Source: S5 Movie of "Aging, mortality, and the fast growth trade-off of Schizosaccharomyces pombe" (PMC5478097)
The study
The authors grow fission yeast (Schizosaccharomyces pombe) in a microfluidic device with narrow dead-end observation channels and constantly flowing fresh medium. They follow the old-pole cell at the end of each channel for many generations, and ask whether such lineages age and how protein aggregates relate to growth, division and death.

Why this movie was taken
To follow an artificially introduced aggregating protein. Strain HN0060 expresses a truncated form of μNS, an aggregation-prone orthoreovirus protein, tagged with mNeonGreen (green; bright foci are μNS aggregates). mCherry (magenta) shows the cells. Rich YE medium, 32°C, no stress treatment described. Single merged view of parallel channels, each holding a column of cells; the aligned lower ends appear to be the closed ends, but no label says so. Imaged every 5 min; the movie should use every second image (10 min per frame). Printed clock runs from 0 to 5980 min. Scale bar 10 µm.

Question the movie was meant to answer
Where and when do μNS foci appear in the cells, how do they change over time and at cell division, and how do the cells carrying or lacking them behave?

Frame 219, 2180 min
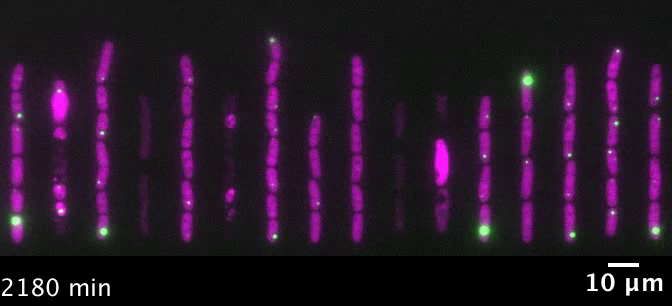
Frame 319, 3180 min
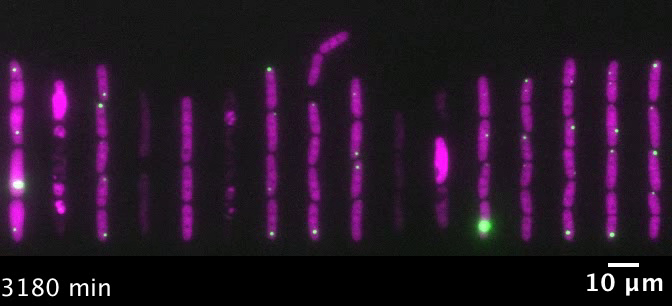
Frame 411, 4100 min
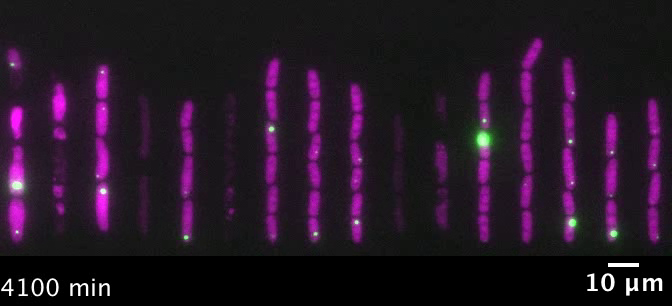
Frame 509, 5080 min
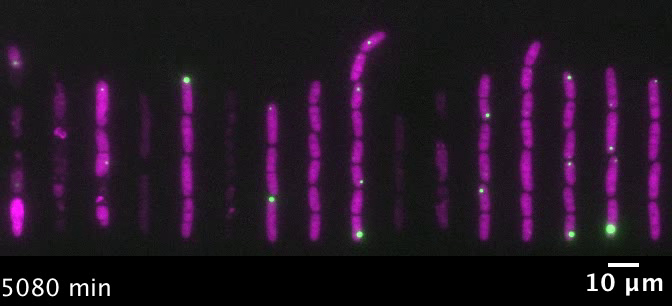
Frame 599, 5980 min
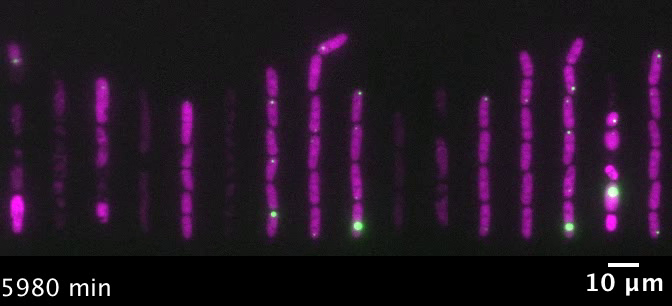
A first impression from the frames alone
ΜNS foci vanish in arrested cells that still keep bright mCherry. The frames show foci persisting for a long time after arrest, then fading while the same cell stays mCherry-bright for hundreds of minutes more. In the first lineage's second cell the large focus is also much weaker at 4610 min than at 4440, before its mCherry is lost. Lysis therefore cannot explain all focus loss. mNeonGreen is more acid-sensitive than mCherry, so I infer a cytoplasmic acidification or vacuole-leak step between arrest and membrane rupture. Aggregate dissolution, proteolysis and green-specific bleaching are alternatives. The order could make focus loss a marker of an intermediate death stage.

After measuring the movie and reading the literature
Dying yeast lose green clumps before red protein
In 10 of 17 dying fission yeast cells, a bright green protein clump faded well before the red protein filling the cell was lost, and in most of these cells a sudden condensation of the cell contents came just before the fade.

What cannot be settled comes first. pH, membrane leakiness and protein amount were not recorded, so the cause of focus loss is untested. The link between a sudden condensation and focus loss was strong in this movie but was not replicated in S4: 3 of 9 step cells, p=0.10.

The reader's observation itself is confirmed. Green μNS foci fade in dying cells that stay full of mCherry. In 10 of 17 such cells the focus halves at least 150 min before mCherry does. Green-only frames show the fade directly, and foci in living lanes keep their brightness over the same periods. Six cells do not follow: two lead by only 3-4 frames, two lose the focus after mCherry, one loses both at once and one loses neither. L1c is intermediate.

Measurement added a step. A uniform detector found one abrupt event in 10 of 17 cells: mCherry brightens and, in nine of them, the outline shrinks by 3-10%. Focus loss fell close to that event in 9 of 10, against 1.5 expected by chance. Cells in a lane are relatives, so the probability is optimistic. A cruder measure gave 6 of 10. The step is not required, because six of seven cells without one also lost their focus.

Shrinkage with concentration suggests loss of osmotic integrity. Budding yeast shrink as propidium iodide enters. By inference, focus loss may often follow first membrane failure, with mCherry escaping later. That would revise the reader's idea of a stage before rupture, but no dye was used here.

Acidification is neither shown nor excluded. In two cells that lost mCherry first, the focus core was nearly intact in that frame and took 30-50 min to halve, slower than simple exchange with medium should be. Yet the halo was half gone by 20 min, and one core was clipped. Green far from the focus generally did not rise as foci faded, with slight rises in two cells, so dissolution into a bright pool is not supported. Slow degradation is slightly favoured.

S4, with Hsp104-GFP, repeats the order: 10 of 16 cells lose green first, with one clear reversal. That fits degradation or acid equally.

Fig 8 and S8 Fig show this strain only up to death, and no text read describes the sequence. Shrinkage at yeast death is known. What remains new is the order in which the markers are lost in these cells, a modest finding.

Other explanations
Acid quench of mNeonGreen, the reader's idea (about 35%). For: both movies carry acid-sensitive green proteins and show the same order; no diffuse rise. Partly against: when soluble mCherry escaped first (L2b, L3c), the focus core was still 0.98 and 0.94 of baseline in that frame and halved after about 30-50 min. But the halo was already 0.72 and 0.86 and reached about half by 20 min, the L3c core had clipped pixels, and its focus sum sagged slightly beforehand. Only two cells; a drift of pH over tens of minutes is not excluded.

Aggregate dissolution (about 15%). Against: green far from the focus (over 14 px) did not rise: L1c 5.1 to 1.3, L1b 2.9 to 2.3, L11d 4.2 to -0.4; it rose slightly in L10a (1.1 to 2.6) and L6a (1.5 to 4.3). Near-focus 'diffuse' values in a check are contaminated by halo. Video coding and black level limit sensitivity; dissolved subunits could also leak out.

Green bleaching (about 3%): foci stable for hundreds of frames, then fade at different times in adjacent cells; living-lane foci unaffected.

Defocus, movement or masking (about 5%, for single cells): L6a falls from about 190 to 25 in one frame and could be a focus expelled or moved. It does not explain slow fades.

Pre-rupture stage: the order relative to mCherry escape holds in 10 of 17, but mCherry escape may be a later failure rather than the first membrane failure. Untested.

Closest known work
PMC8689514 (opened, passages) is nearest: budding yeast in stationary phase shrink about 27% in area as propidium iodide or phloxine B enters. Same: abrupt shrinkage at death. Left as new here: rich-medium spontaneous death in fission yeast, condensation next to loss of an aggregate's green signal, with cytosolic mCherry held for hours to days.

PMC5478097 (source, opened): same movies; analysis stops at death point.

PMC5597794 (opened, passages): authors' commentary; aggregation accelerates before death; no order of marker loss in those passages.

PMC5332158 (opened, passages): fission yeast lifespan, dying-cell length and sibling fate; no aggregate or marker-loss order in those passages.

PMC6508812 (search opening only): most fluorescent proteins dim below pH 6. PMC8623074 (search opening only): drug-induced vacuole permeabilisation and death in budding yeast. Both bear on mechanism only.

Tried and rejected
Global dimming or focus drift: rejected. Merge masking: rejected. Dissolution into a fluorescent pool: not supported, with limited sensitivity. First onset measure chose late tails in L1d and L11c, so a first-passage measure replaced it; both results are reported. First jump detector was too crude because of saturation. S4 steps without green loss: 361b (four brightening steps, no loss) and 276d (brightening, no loss then) show that a red step alone does not predict green loss. Lane 1 top focus: sits in a separate small cell that keeps mCherry. S4 lane x533 set aside for displaced frames 243-252.

